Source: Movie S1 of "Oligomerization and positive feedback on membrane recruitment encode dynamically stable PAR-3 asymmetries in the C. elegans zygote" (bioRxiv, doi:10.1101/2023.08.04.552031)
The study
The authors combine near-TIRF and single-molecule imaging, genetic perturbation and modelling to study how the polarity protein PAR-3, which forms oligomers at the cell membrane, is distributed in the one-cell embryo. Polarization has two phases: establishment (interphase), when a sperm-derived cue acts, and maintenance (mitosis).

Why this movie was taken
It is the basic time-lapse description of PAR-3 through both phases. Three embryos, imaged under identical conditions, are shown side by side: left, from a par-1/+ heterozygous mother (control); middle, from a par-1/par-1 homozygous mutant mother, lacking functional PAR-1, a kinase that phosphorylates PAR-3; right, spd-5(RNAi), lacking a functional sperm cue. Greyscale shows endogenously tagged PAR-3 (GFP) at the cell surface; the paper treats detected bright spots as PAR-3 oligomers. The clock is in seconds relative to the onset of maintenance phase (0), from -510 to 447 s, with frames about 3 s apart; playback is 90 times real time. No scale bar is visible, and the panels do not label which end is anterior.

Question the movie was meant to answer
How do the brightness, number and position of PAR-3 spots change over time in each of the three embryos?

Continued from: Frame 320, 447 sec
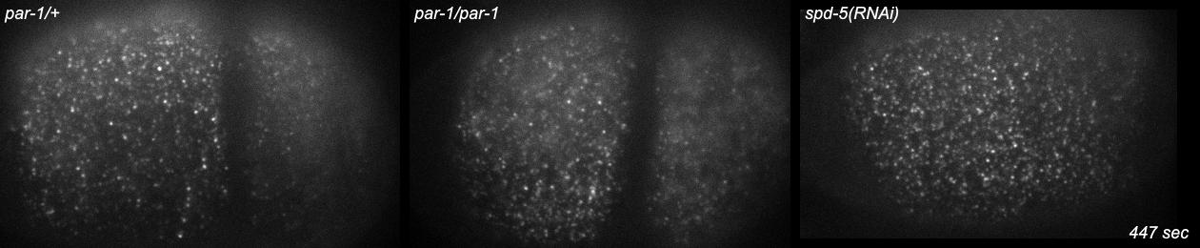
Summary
PAR-3 polarity combines oligomer assembly, which makes PAR-3 persist on the membrane, with cortical flow, which probably carries the oligomers anteriorly. At -510 s PAR-3 is unpolarized in all three zygotes, but the par-1 mutant already has many bright oligomers. In the mutant, shared movement builds an anterior cap with its boundary at mid-embryo by -339 s, and the posterior cortex keeps flowing afterwards. The control accumulates brighter oligomers while its posterior half begins to flow from about -400 s; its margin then retreats steadily by about a third of the embryo's length, between about -330 and -110 s. Local pulses gather and release oligomers inside both caps. Without a functional sperm cue, spd-5(RNAi) assembles oligomers too, but in shifting patches that favour neither end and smooth out around 0 s. During maintenance, oligomers shrink from about 15 s in the control, more slowly in the mutant, and only after about 100 s in spd-5(RNAi); both caps persist. This fits cell-cycle inhibition of assembly, with PLK-1 a plausible agent from other work (PMC7859328). Oligomers partly recover in the control from about 267 s and in spd-5(RNAi) from about 350 s. From 357 s cytokinesis partitions PAR-3 in the control and mutant, while their cortex rotates around the long axis, most strongly in the mutant.

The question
The movie answers this well for these three embryos, for position and for relative brightness and number. Control bright spots rise from almost none (-510 s) to nearly 200 (about -250 to -210 s) while becoming anterior, hold near 140 to 150 until about 15 s, fall to a minimum near 200 s, and partly recover by 447 s. The par-1 mutant starts with over 100, polarizes by -339 s, dims more slowly, and shows no clear rebound, with small spots faintly visible posteriorly late on. In spd-5(RNAi), bright spots rise until about 0 to 90 s and stay widespread, fall to about a third by 300 s, then rise again to 447 s, with no strong polar bias, although one end looks slightly sparser. With one embryo per condition, and possible bleaching, saturation, focus, folding and rotation effects, rates and causes remain uncertain.

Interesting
First, the mutant's oligomers are bright before visible polarity (-510 s), so PAR-1 may limit PAR-3 assembly throughout the early cortex. The difference is clear, its cause only moderately so, because the mutant may also be further along. Stage-matched embryos with measured PAR-3 levels, and acute PAR-1 inhibition, would test it.

Second, crowded oligomers in the mutant repeatedly separate again (-144, -111, -42 s), so contractility may concentrate them without fusing them. I am fairly confident for most spots, less so for the tightest knots. Two-colour single-molecule tracking and subunit counting, with and without myosin inhibition, could distinguish fusion from overlap.

Third, shrinkage starts at different times and reverses late: spd-5(RNAi) spots dim about 100 s after the control's and brighten from about 350 s, without furrow or rotation. Bleaching cannot cause a rise, and falling mitotic inhibition could. Confidence is moderate, because closer membrane contact or imperfect clock alignment might contribute. Imaging with a membrane marker and a mitotic marker, and holding embryos in mitosis or inhibiting PLK-1 acutely, would show whether assembly follows the cell cycle.

